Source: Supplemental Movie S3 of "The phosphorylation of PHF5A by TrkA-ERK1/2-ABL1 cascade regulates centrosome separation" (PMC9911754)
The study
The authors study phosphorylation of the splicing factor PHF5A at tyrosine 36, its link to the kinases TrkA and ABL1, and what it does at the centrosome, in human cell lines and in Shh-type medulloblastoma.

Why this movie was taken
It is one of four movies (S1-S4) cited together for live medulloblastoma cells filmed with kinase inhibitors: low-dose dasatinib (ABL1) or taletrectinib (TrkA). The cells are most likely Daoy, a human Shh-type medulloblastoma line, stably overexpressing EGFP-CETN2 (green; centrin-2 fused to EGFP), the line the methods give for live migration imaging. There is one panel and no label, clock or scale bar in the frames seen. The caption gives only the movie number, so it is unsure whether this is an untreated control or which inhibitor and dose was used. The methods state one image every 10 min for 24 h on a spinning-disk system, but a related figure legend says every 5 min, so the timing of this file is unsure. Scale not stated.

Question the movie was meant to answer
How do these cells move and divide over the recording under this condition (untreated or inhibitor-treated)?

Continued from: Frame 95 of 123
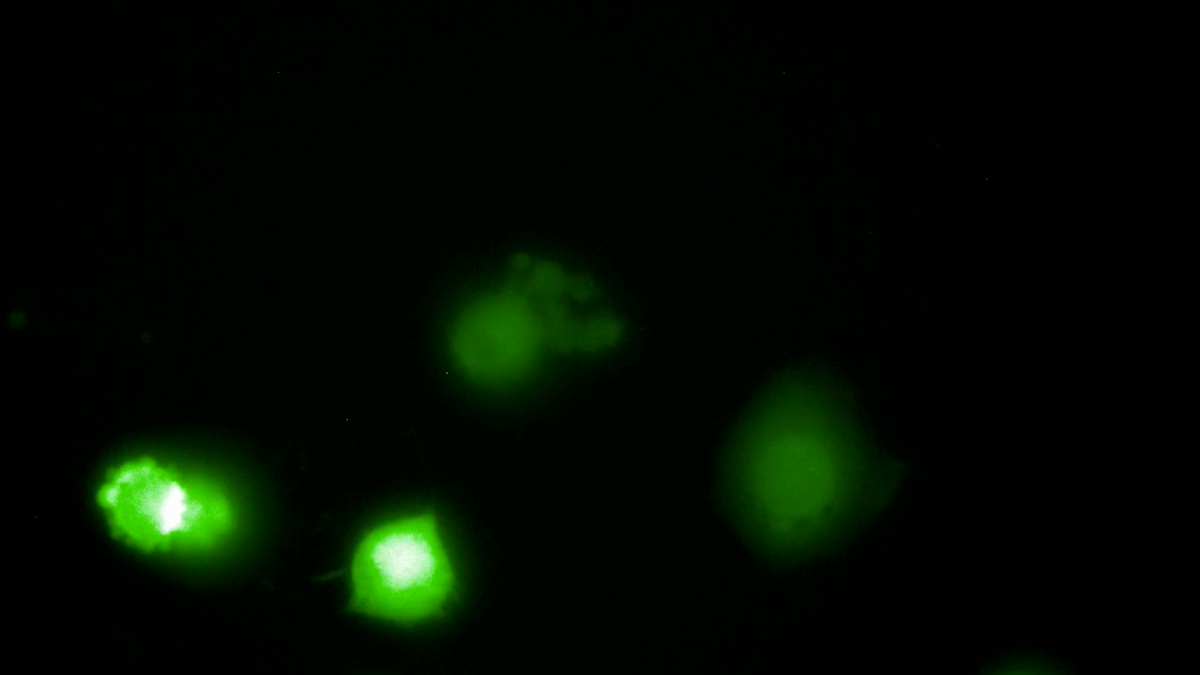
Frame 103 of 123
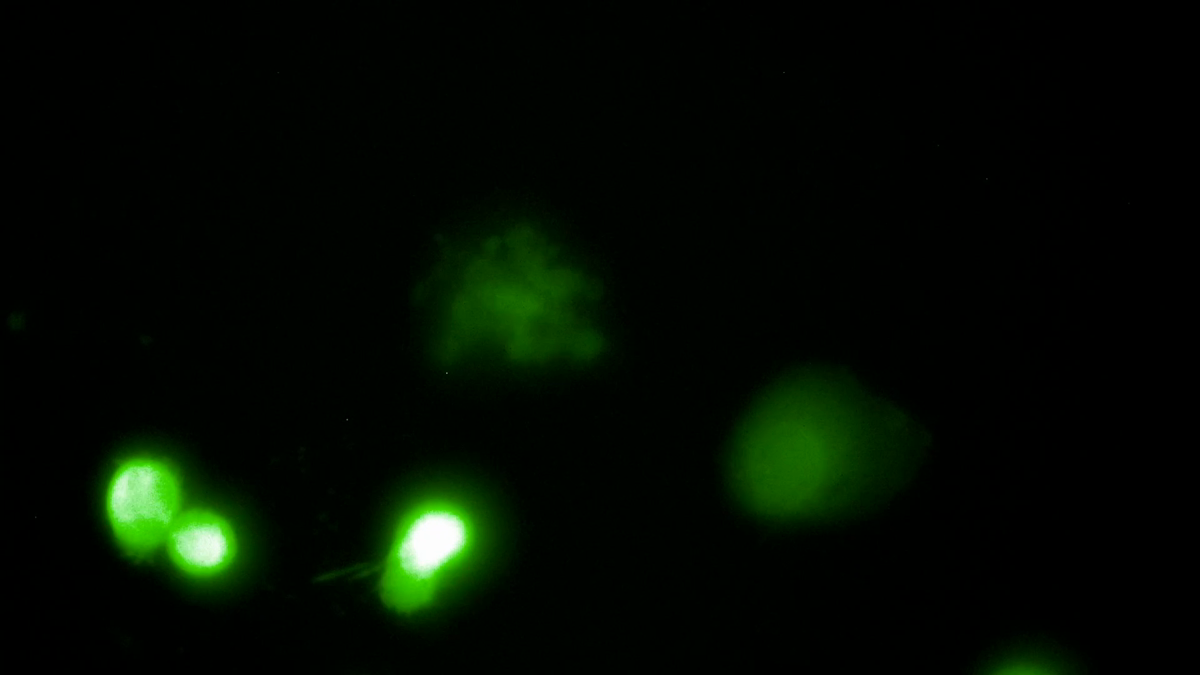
The two daughters are now clearly separate cells, which makes furrow regression very unlikely. They roll apart from their stack between frames 98 and 100, and their blebs subside into smooth outlines by 103, so the cortex has probably settled. One daughter is smaller, through tighter rounding or volume loss; neither has respread.

The triangular cell loses its corners but does not become a sphere. Its thick, bright mass shifts to one end, leaving a dimmer lobe and retraction fibres behind, so lopsided contraction or partial detachment now fits better than mitotic rounding, though saturation hides its nucleus.

The long-rounded cell's compact body opens out into dim lobes between frames 100 and 103. Its summed EGFP-centrin-2 stays within a few per cent while it dims, so the soluble reporter is redistributed rather than leaked and the membrane is probably intact. Vigorous blebbing over the whole surface or thinning by spreading fits better than rupture, though early apoptosis could still look like this.

The formerly blebbing cell widens its pointed lamella into a broad one, with the nucleus at the opposite end. It is probably polarising to migrate, but has barely moved.

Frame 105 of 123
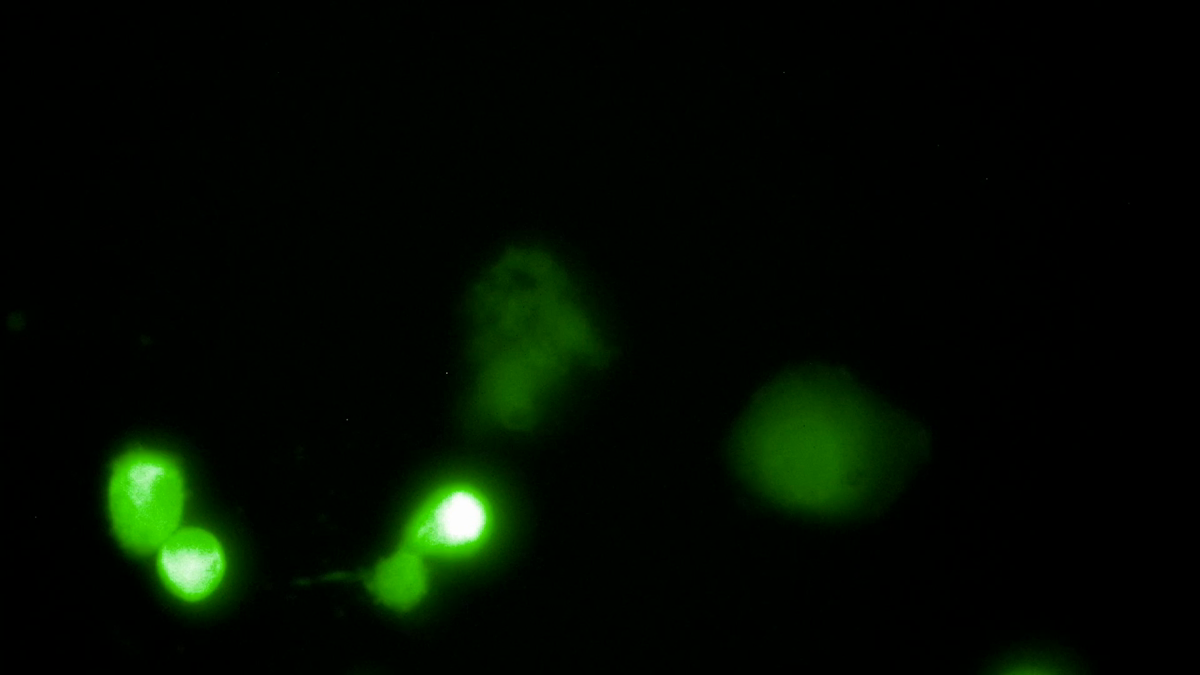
The triangular cell is pulling into two unequal parts. Its bright, thick body moves away from the dimmer lobe, and the bridge between them narrows from a broad shoulder to a tight neck by 105, within about 10 or 20 min. The lobe keeps its fibre to the substrate, so it is probably an anchored piece of cytoplasm that cortical tension is squeezing from the retreating body. Unequal cytokinesis is possible, but no clear mitotic sphere came first, and neither separation nor a second nucleus is visible.

The long-rounded cell gathers its scattered lobes into one elongated body and pushes out a broad, rounded lobe toward its neighbour, with its total reporter still retained. A living, strongly blebbing cell with an intact membrane explains this coordinated reshaping at least as well as early death, although injury remains possible.

The daughters stay separate and rounded. Their saturated areas shrink, perhaps because they are beginning to flatten. The formerly blebbing cell's nucleus shifts toward the centre, with little net crawling.

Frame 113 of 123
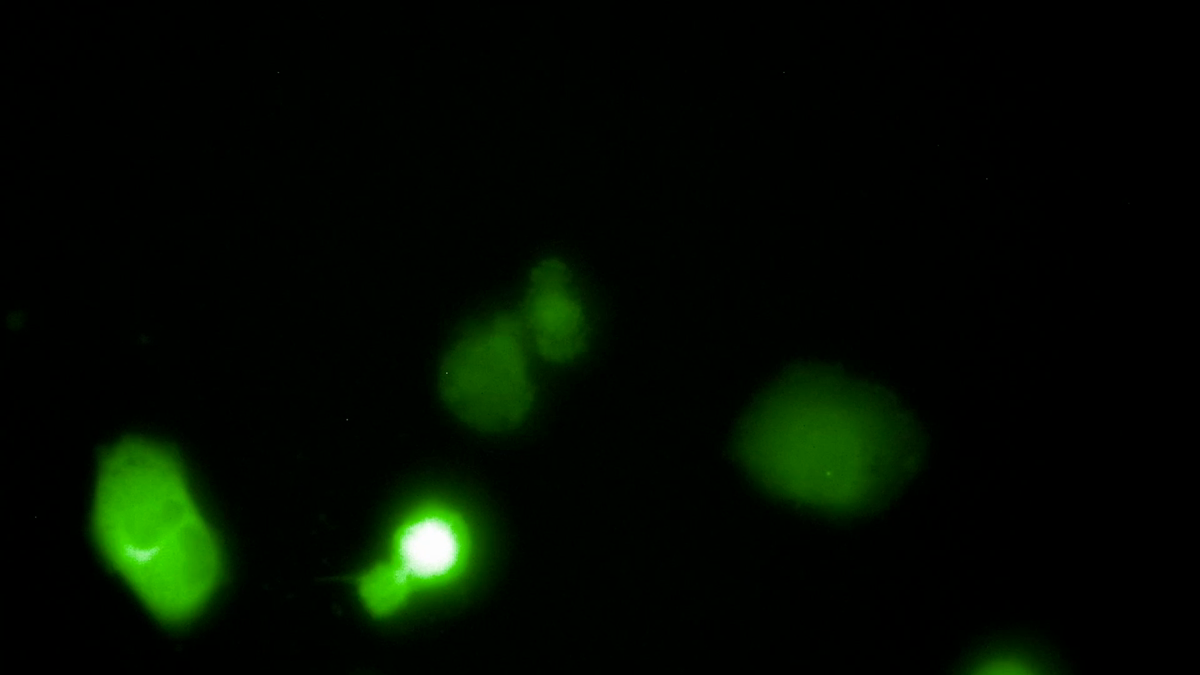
The two daughters are finally respreading, side by side, as post-mitotic cells do when they rebuild adhesions and their cortex relaxes. They broaden fastest between frames 106 and 108, then flatten until their saturation fades and the saturated patch where they overlap shrinks to a crescent. By 113 a contact line separates them, and each shows a broad, faintly dimmer oval near it, probably its nucleus. This supports two living daughters in interphase and weakens my earlier worry about death, some 2.5 or 5 h after division.

The triangular cell has not completed its split. Its body rounds into a sphere and settles back against the lobe, shortening the neck, so fragment loss and unequal cytokinesis are both unsettled; contraction or late mitotic rounding also remains open.

The long-rounded cell parts into a smooth lobe and a shrinking, beaded remainder. The lobe swells until frame 111 and then draws in slightly. It gains about a third in reporter while the remainder loses about a third and their sum barely changes, so cytoplasm probably flows from one to the other through a connection, though overlap makes the border uncertain. The formerly blebbing cell withdraws its lamella without migrating.

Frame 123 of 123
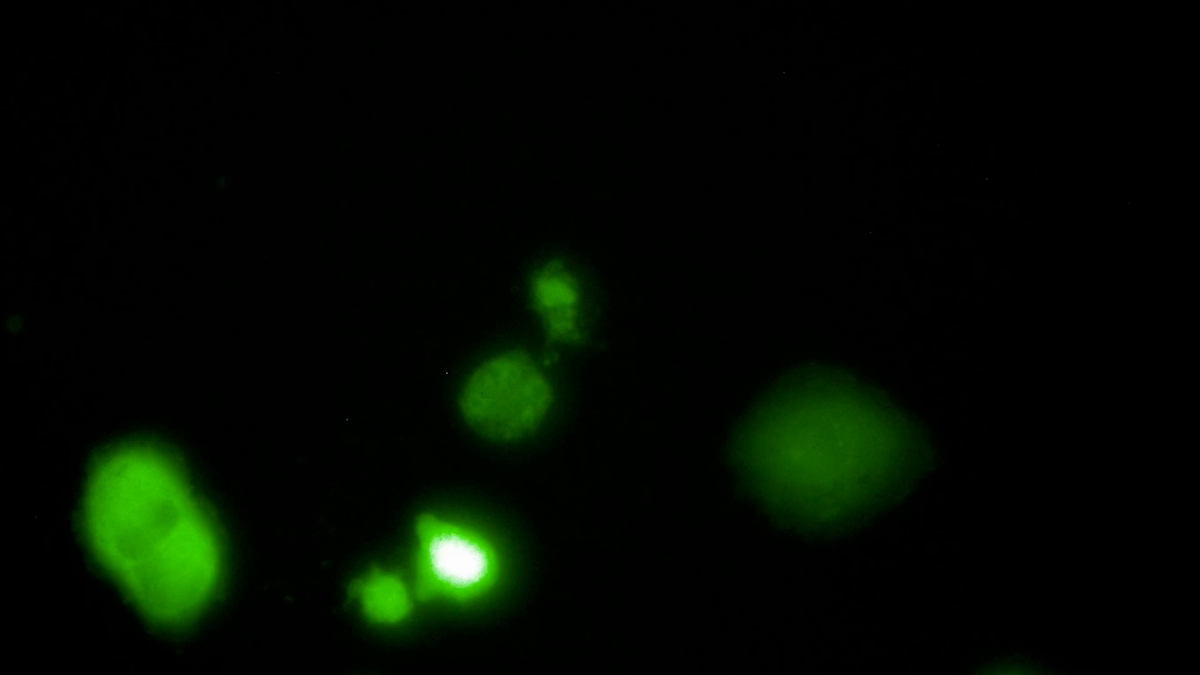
The triangular cell now appears to part from its lobe. By frame 116 the body pulls away and re-forms a pointed corner, probably by gripping the substrate again, while the lobe rounds up with a ragged edge and its fibre fades. Loss of an anchored fragment fits better than unequal cytokinesis, since no nucleus is visible in the lobe, though a thin thread could still join them.

The long-rounded cell's two parts touch again around 116, then draw apart until only a beaded strand lies between them: the smooth lobe contracts into a mottled sphere and keeps its reporter, while the remainder breaks into beads, shrinks and loses some. This favours fragmentation and probable death of the remainder, or two touching cells of which one is dying.

The daughters stay flattened together; their saturated crescent fades as overlap or thickness falls, and a dim nuclear oval remains visible in each. The formerly blebbing cell stays spread without migrating, its centriole point still in view.

Overall, this field shows one prolonged division, repeated contraction and respreading, and little net migration; without a known treatment, none can be assigned to kinase inhibition.

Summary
These medulloblastoma cells repeatedly shift between adhesive spreading and cortical contraction. Soluble EGFP-centrin-2 fills them, so brightness mostly follows cell thickness. Every fifth frame is a repeat, leaving 98 distinct images, so the movie spans about 8 or 16 h, at 5 or 10 min per image.

The elongated cell withdrew its ends and rounded by frame 46 (about 3 or 6 h), elongated at 74 and was two daughters by 75 (about 5 or 10 h). The daughters spread briefly, re-rounded by 81, blebbed and piled up, then separated by 100–103. They respread from about 106 and ended flattened side by side.

The compact cell pulled between anchored corners, contracted from 94, and from 105 drew away from a lobe that looks separate from 116. The sphere present at the start stayed undivided for hours and blebbed. It kept most of its reporter, and ended as a rounded body beside a beaded remainder, probably dying in part. A small blebbing cell respread into an interphase cell with a visible centriole point. Contractility thus outweighed sustained, directed crawling.

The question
The movie answers this partly. Cells extend ruffles, lamellae and pointed corners (31, 48, 66, 95), but they withdraw or re-anchor them with little net migration. One division is clear (74–75), with about 115 or 230 min from rounding to division and delayed daughter respreading (106–113). For comparison, HeLa mitosis has a median of 52 min (PMC3180452), and four divisions in Movies S1 and S2 take roughly 11–14 image intervals from rounding to furrow, against about 23 here. The triangular cell's split (105–123) is probably fragment loss, but unequal cytokinesis is not excluded.

Only a few cells are visible, and thickness and saturation hide chromosomes and spindle poles. The companion movies hold about twice as many distinct images; if all four cover the same time, this one was taken every 10 min and that mitosis lasted nearly 4 h, but this is a guess. None of the four has a stated treatment, so none can serve as a known control. Repeated blue-light exposure can itself prolong mitosis, and phototoxic damage can cause blebbing (PMC10620154). The movie therefore cannot show whether ABL1 or TrkA inhibition caused the slow division or poor migration.

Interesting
1. The daughters spread by 76, re-rounded by 81 and respread only after 106. Adhesion or cortical relaxation may fail temporarily after cytokinesis. The sequence is fairly certain, its cause unknown. Test: image paxillin, F-actin and myosin II in many treated and control divisions, with a DNA marker and matched light dose.

2. The triangular cell apparently leaves a lobe behind (105–123). Contractility exceeding the release of old adhesions could tear off cytoplasm. Confidence is moderate, because a thread or hidden nucleus remains possible. Test: label membrane and DNA, image in z-stacks, and lower contractility with a ROCK inhibitor.

3. A single point travels with the respread cell from 48 to 122 whenever it is in focus, and similar points appear in the companion movies, so it is very probably the centrioles. This field can therefore report centrosome position in one thin cell, but not in the thick, saturated mitotic one. The nucleus is dimmer than cytoplasm in the elongated cell (1) but brighter in the respread cell (85). XPC, a DNA-repair partner, draws centrin-2 into the nucleus (PMC3737541), so its distribution may vary with cell state, although thickness could explain this; confidence is low. Test: confocal nuclear-to-cytoplasmic ratios, with γH2AX, XPC and pericentrin staining.

